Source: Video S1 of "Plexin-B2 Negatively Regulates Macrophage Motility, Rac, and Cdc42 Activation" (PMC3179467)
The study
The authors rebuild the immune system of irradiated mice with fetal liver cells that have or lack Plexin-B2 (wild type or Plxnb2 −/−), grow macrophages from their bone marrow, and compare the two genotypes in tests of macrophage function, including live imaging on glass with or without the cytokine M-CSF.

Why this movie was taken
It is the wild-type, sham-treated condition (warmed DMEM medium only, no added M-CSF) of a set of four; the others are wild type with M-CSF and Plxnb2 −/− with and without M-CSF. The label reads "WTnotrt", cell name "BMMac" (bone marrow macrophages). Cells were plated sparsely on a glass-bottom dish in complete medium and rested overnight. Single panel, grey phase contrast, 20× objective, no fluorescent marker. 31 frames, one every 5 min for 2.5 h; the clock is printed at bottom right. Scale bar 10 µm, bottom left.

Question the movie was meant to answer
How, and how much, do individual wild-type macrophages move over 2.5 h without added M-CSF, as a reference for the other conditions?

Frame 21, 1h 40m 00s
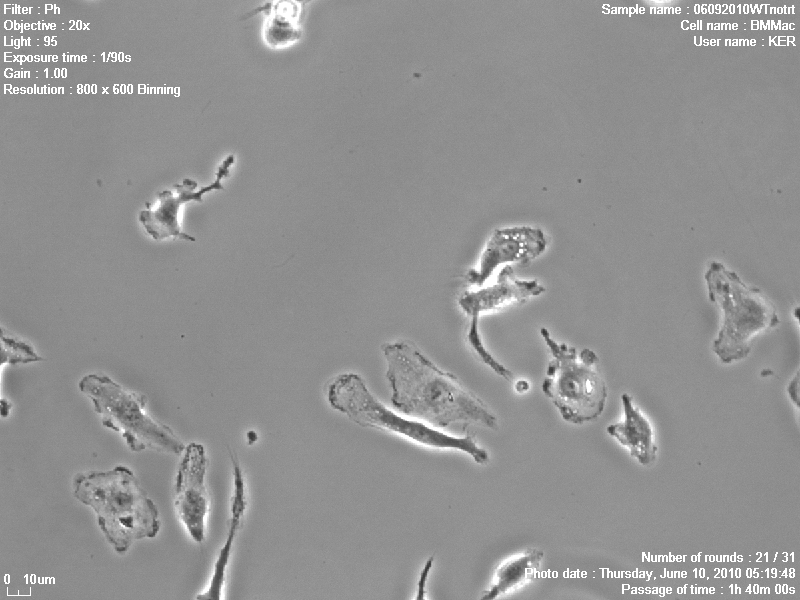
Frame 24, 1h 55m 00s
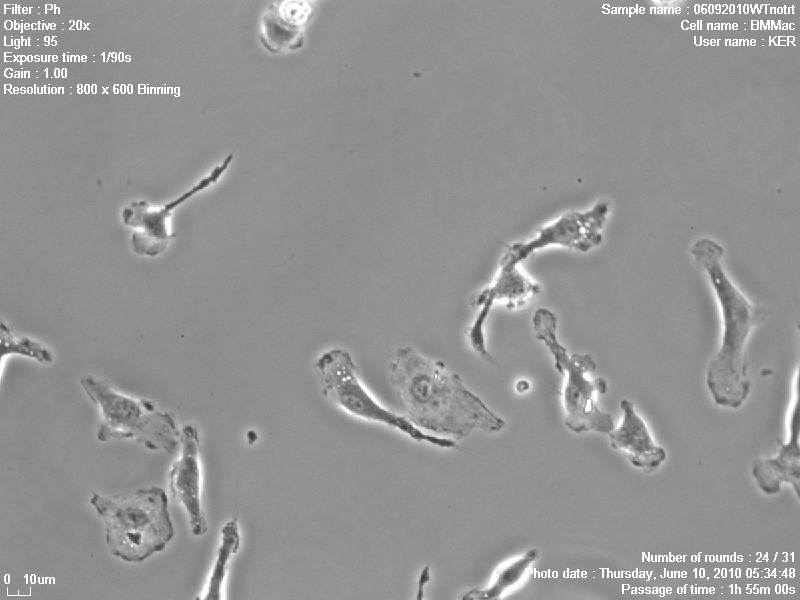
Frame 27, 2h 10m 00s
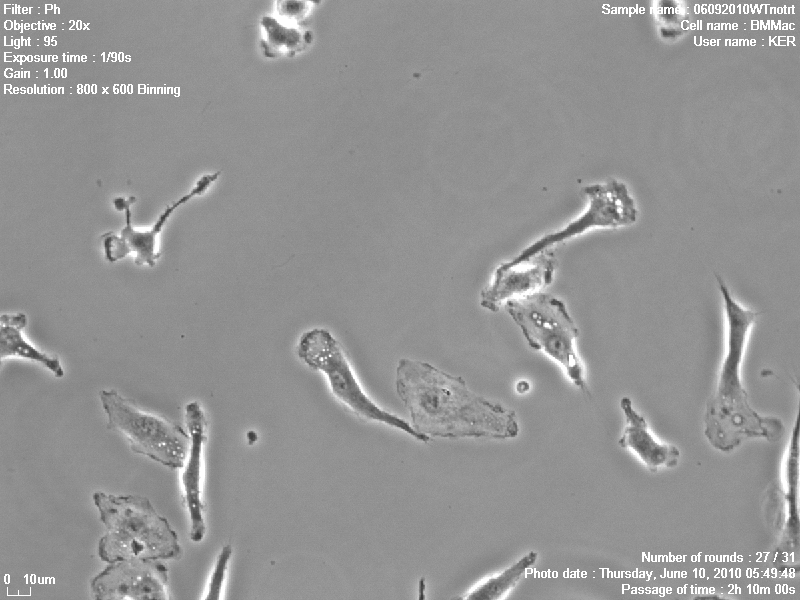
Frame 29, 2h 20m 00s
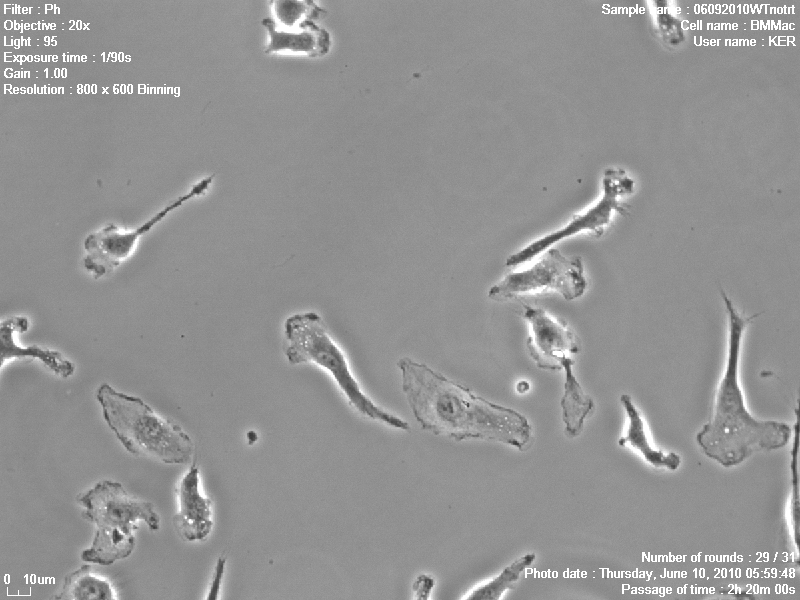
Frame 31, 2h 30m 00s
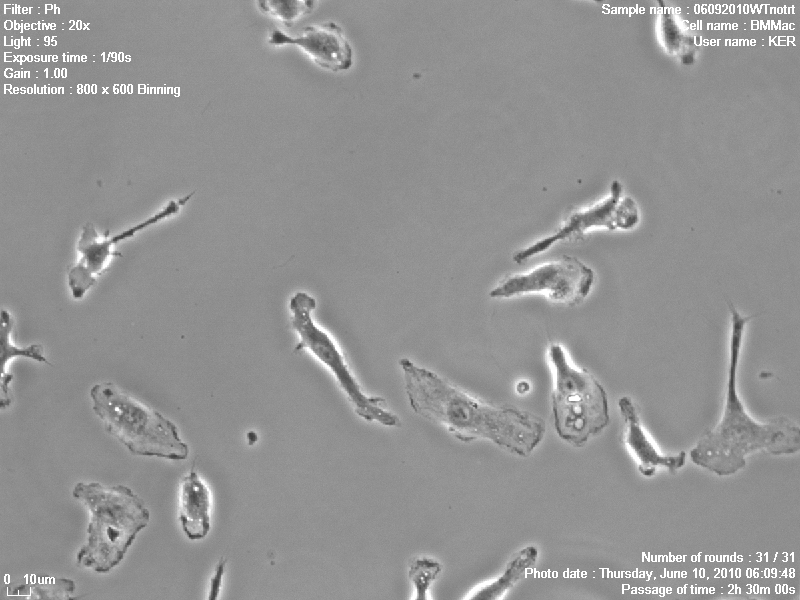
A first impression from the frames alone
A new front seems to bloom from the end of a retraction fibre at the cell's old rear. Seen: at frame 27 the crescent cell's rear tapers to a point with a fine fibre trailing from it. At frame 28 a thin stalk with a small spread pad lies along almost the same line, the pad close to where the fibre ended. The pad widens into a leaf, and by frame 31 the nucleus is in it. The pad appears before the contacted front visibly lets go (frame 29). A similar thin arm with a spread tip forms in this cell at frames 22-25 and also becomes the front. Known: retraction fibres keep adhesions and can guide re-spreading, best described after mitosis. Inference: the macrophage may keep a membrane link to its old footprint and restart actin assembly at the far end, so the lamella forms away from the body and the body then moves through a neck. This would make reversal partly a return to ground already prepared. It also weakens a pure contact-inhibition reading, because the new front precedes the separation.

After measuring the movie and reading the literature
A macrophage reverses from its stuck tail tip
In one event, a mouse macrophage touching a neighbour built its next front at the tip of its thinning tail, but the movie cannot show whether the fine fibres trailing from that tail guided it.

The decisive test cannot be run here: frames are 5 min apart and nothing marks adhesion or membrane. What follows is one event, set against a small count.

A macrophage wedged between two neighbours reverses at the end of the movie. In frame 27 its rear is a short tail with real fine fibres reaching about 7 µm further (contrast -6 to -10 against -1.35 ± 0.54 in bare background). In frame 28 a stalk roughly 2 µm wide carries a pad of about 85 µm², which becomes the front and receives the nucleus by frame 31. The pad is there while the old front still touches the neighbour and the nucleus is still moving toward it.

That the front blooms from a fibre's far end is not established. The stalk ends 1-5 pixels from where the tail ended five minutes before, and runs about 2 µm beside the main fibre. The best account is that the tail tip stayed stuck, the body drew it into a neck, and a lamella restarted at the tip.

Some measurements do not help that account. The fibre end lies inside the pad, and taper and fibre merge. The pad grew at 2.4-2.7 µm/min, faster than this cell's other measured tail-born fronts (0.5-1.6), though slower than one in a Plexin-B2-deficient cell (4.1).

Of 11 fibre-bearing tails or processes scored by eye in 8 cells, 5 became the front, but 4 of those are this one cell, including its apparent reappearance in Video S2; the fifth is in S3. Six did not, including an S4 tail whose pad formed and was lost. A similar stalked pad arose in S3 with no visible fibre ahead. In these examples a visible fibre was neither enough nor needed; thinner fibres may be missed.

The idea of returning to prepared ground gets no support: every direction around the tail tip had been covered by this cell minutes earlier. Contact may be the trigger, but no contact-free control was counted, and 5 min frames cannot order collapse and protrusion, which in osteoblasts are about a minute apart.

The source paper reports velocity, not this. Nearest in print is a new lamellipodium at the stalled rear on microlanes; respreading along fibres is stated for daughter cells after mitosis. What is left is a clear single example in a primary macrophage, with cause and mechanism untested.

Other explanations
1. The fibre seeds or guides the pad (the reader's reading).
FOR: fibre end inside the pad; faster than this cell's other fronts; main 14-16 and S2 6 fronts also enter ground where fibres lay.
AGAINST: stalk is about 2 µm off the main fibre; 6 of 11 fibre-bearing tails did not become the front; a similar stalked pad formed with no visible fibre ahead (S3 21-23); alignment is partly forced by geometry.
About 0.15.

2. Footprint preference: regrowth favours old ground.
Tested, not discriminating. The pad site was covered by this cell, but so were sites at the same distance in all 8 directions round the tail tip: 50-73% cell pixels at every bearing in frames 20 (pad bearing 59%) and 56-73% in 21 (pad bearing 72%). Lying on old ground is therefore no evidence for memory.
About 0.1.

3. Contact as the trigger (contact inhibition).
FOR: the cell was touching a neighbour around both reversals, frames 22-25 and 27-29.
AGAINST: the nucleus still advanced toward the neighbour when the pad appeared, whereas hemocytes retract first (PMC4398973). No contact-free control was counted. A front before visible separation does not weaken this rival at 5 min sampling, since osteoblast distal protrusions follow collapse by about a minute (PMC5482063).
About 0.5 as trigger; not exclusive with the site of the front.

4. Artefact (drift, debris, another cell): below 0.03.

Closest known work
Nearest: PMC7153896 (passages opened). MDA-MB-231 cells on microlanes: the front stops, the trailing edge stalls, a new lamellipodium emerges at the opposite free edge. Same: reversal from the former rear. Differs: confined cancer cells; no fibre in passages read.
PMC7614879 (passages opened): says daughter cells respread along retraction fibres to re-occupy the mother's footprint. Same: the proposed mechanism. Differs: mitotic exit.
PMC8257581 (passages opened): epithelial cells favour their own footprint and oscillate, over hours.
PMC5482063 (passages opened): Plexin-B1 contact repulsion in osteoblasts, collapse then distal protrusion.
PMC4398973 (passages opened): hemocytes retract before the new protrusion.
Left as new: one primary macrophage event where the new front appears as a pad on a necked, fibre-bearing tail while the old front is still in contact. Ten title-and-abstract searches of open papers returned no report of this in macrophages, which does not show there is none.

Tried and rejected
Footprint-occupancy test: covered ground in all 8 directions, so it supports no memory; my earlier use of 'lies on old ground' as support is withdrawn. Occupancy in frames 24-27 is confounded by halo. 'Ordinary rate' narrowed: fastest of this cell's measured tail-born fronts. Drift artefact rejected. Texture segmentation failed on halo and inclusions. Bead registration of S1 to S2 by brightest pixel failed; same field rests on clocks, bead, inclusion and layout by eye. The count of 11 is from crops chosen by eye, not a census or blind score. S5 and S6 (10 min wound movies) not opened.

